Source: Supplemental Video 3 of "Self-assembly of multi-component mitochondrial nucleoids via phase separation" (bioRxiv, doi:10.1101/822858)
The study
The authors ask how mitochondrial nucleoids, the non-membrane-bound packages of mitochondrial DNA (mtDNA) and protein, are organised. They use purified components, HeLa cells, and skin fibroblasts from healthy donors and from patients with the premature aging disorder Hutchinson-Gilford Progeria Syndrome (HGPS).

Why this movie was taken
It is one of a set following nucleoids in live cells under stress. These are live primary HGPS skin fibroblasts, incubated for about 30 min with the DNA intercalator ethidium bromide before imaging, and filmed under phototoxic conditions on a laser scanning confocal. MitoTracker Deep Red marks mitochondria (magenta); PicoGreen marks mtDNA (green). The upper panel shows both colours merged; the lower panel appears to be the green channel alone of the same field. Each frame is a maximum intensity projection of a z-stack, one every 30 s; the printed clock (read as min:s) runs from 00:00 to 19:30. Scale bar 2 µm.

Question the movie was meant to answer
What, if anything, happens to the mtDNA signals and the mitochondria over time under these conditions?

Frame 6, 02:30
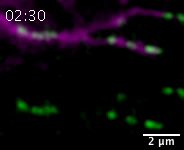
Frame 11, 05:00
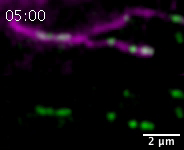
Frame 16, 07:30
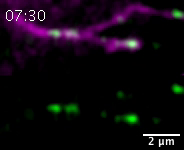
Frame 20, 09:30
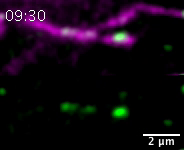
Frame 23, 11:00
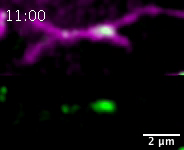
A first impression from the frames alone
Small mtDNA-like PicoGreen spots persist outside visible mitochondria, first appearing near the upper-branch nucleoid pair. Frames: two bodies sit on the outer upper branch at 04:00. At 05:00 one remains there and another lies about 1 µm off the branch at a similar distance along it. At 05:30 one spot touches the lower tip and a second lies farther out. A spot without clear MitoTracker then wanders nearby and is still seen at 09:30. The notes treated it as fading or as a faint mitochondrion entering the field. Inference: it could be an expelled nucleoid, an mtDNA-carrying vesicle or endosome, or a small depolarised fragment. The tip body brightens after the 05:30 contact, so uptake is possible but unseen.

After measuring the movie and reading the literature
A DNA-dye spot wandering outside visible mitochondria
In one movie of a stressed patient cell, one small dim DNA-dye-stained spot is first seen at the picture's edge and wanders for about five and a half minutes where no mitochondrion is visible, but nothing shows that it was thrown out of a mitochondrion or that it is mitochondrial DNA.

What cannot be tested comes first: nothing in this movie identifies the spot as DNA, mtDNA, vesicle or mitochondrion. There is one track in one movie.

The spot itself is real. One detector finds no MitoTracker-free green spot in frames 1-8, then one in each of frames 9-20 in the dark area right of the lower branch. It is about a fifth as bright as the outer upper-branch body. The red under it equals the codec bleed in the green-only panel, so no MitoTracker is measurable, although the display clips its black level. It steps 0.6 um per frame, about three times farther than one nucleoid held in the branch.

Two links in the first reader's story fail. At 04:00 both pair bodies are on the branch, and the spot is already present, cut by the picture's right edge. The outer body sits three pixels from that edge, so its later absence can be cropping. Frame 10, which the reader did not see, has the spot well inside at 04:30. Two measurements go the other way: a faint bridge joins spot and outer body at the edge, and summed pair signal falls as the spot enters. The pair recovers by 06:00 and had fallen as much earlier without a spot, so budding is neither shown nor excluded. Uptake is not supported: lower-branch green drops right after the 05:30 contact.

Three of four other movies have comparable spots, including HGPS and WT fibroblasts without ethidium; WT with ethidium has none. None shows expulsion. In HeLa Video 10, the only opened movie with TFAM, PicoGreen-rich, TFAM-poor spots rise from 0-1 to 6-9 per frame late on, while the ratio on mitochondria holds. One TFAM nucleoid there turns green-bright, TFAM-poor and MitoTracker-poor within two frames, then partly reverts; a Video 1 body also reads low and then higher MitoTracker. These cases only suggest that absent MitoTracker need not mean exit.

My reading is a small mobile organelle entering the crop: a fragment with little MitoTracker first (about 40%), a dye- or DNA-holding endolysosome second, an expelled nucleoid third. That ranking is inference.

The passages I read speak of fusion only; Fig. 4E shows unmarked off-mitochondria green spots at 20 min, and supplementary figure images were not opened. Ethidium-induced DNA foci outside mitochondria and endosomal capture are published with membrane labels (PMC9640553; PMC11970507). What remains new is one unidentified live sighting.

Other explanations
1) Endolysosome or other vesicle holding dye, autofluorescence or degraded DNA (about 30%). Seen for: mobility; late off-MitoTracker green spots in 1 of 1 TFAM-labelled movie (Video 10) mostly have red/green 0.3-0.45 against about 1.6 on mitochondria, and one has TFAM 0-9 units from first sight. Against: different cell type, TFAM overexpression, slower sampling and other display scaling; a few off spots there have high TFAM (ratios 0.75-1.2). No lysosome marker: untested.
2) Expelled nucleoid or mtDNA-carrying endosome/MDV (about 20%). For: first seen 0.5-0.6 um from the branch; faint bridge at the edge column; coincident fall in pair signal; EtBr is known to raise extramitochondrial DNA foci. Against: both pair bodies are on the branch when the spot appears, and the pair signal recovers. An event beyond the edge cannot be tested.
3) Debris, or an organelle of another cell, above or below in the projection (about 8%); untestable in a projection.
4) Pure artefact (about 2%). Against: 12 of 12 detections after 0 of 8; no displaced MitoTracker blob in most frames, though a faint one is visible at f12.
Uptake by the tip body: not supported.

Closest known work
Nearest opened: PMC9640553 (keyword passages; Sen et al. 2022): EtBr treatment increases DNA foci outside the mitochondrial network, more so with Samm50 knock-down, and mtDNA meets VPS35 endosomes. Same: EtBr and DNA signal outside mitochondria. Differs: immunostaining with quantification, not one PicoGreen track under phototoxicity. Left as new: only a live, unidentified, single-spot sighting.
PMC11970507 (passages; 2025): mtDNA replication stress gives TOM20-negative DNA foci, BAX-dependent, passing to recycling organelles. Differs in trigger, markers and time scale.
PMC6120664 (passages; Riley 2018): DNA and TFAM together outside mitochondria after outer-membrane permeabilisation; TFAM imaged live because PicoGreen bleached. Differs: apoptosis; TFAM retained.
PMC6143240 (passages): DNA dyes stain all cell DNA; identity of cytoplasmic spots was established by TFAM colocalisation.
PMC4463621 (abstract only): PicoGreen cytoplasmic mitochondrial staining absent from rho0 cells, which favours mtDNA for baseline spots, not stressed cells.

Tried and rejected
Origin from the upper pair: not supported but not excluded; both bodies and the edge-cut spot coexist at 04:00, and the coincident fall in pair signal is within its earlier fluctuation. Uptake at the tip: not supported, signal falls directly after contact. Noise or codec artefact: rejected. EtBr- or HGPS-specific effect: not supported, 2 movies without EtBr (HGPS and WT) have such spots and 1 with EtBr (WT) has none; one movie per condition, so no rate is claimed. Diffusion coefficient: not claimed; MSD is 0.42-0.50 um2 at 30-90 s and about 0.8 at 120-150 s, with identity assumed. Detections at the top and left edges in a check were not used (panel border, clock region blanked). Scale-bar pixels in a check were masked in a check. Not run: tracing each Video 10 green spot back to a TFAM nucleoid; Videos 5-9 were not opened (in vitro and FRAP, no MitoTracker in the captions).

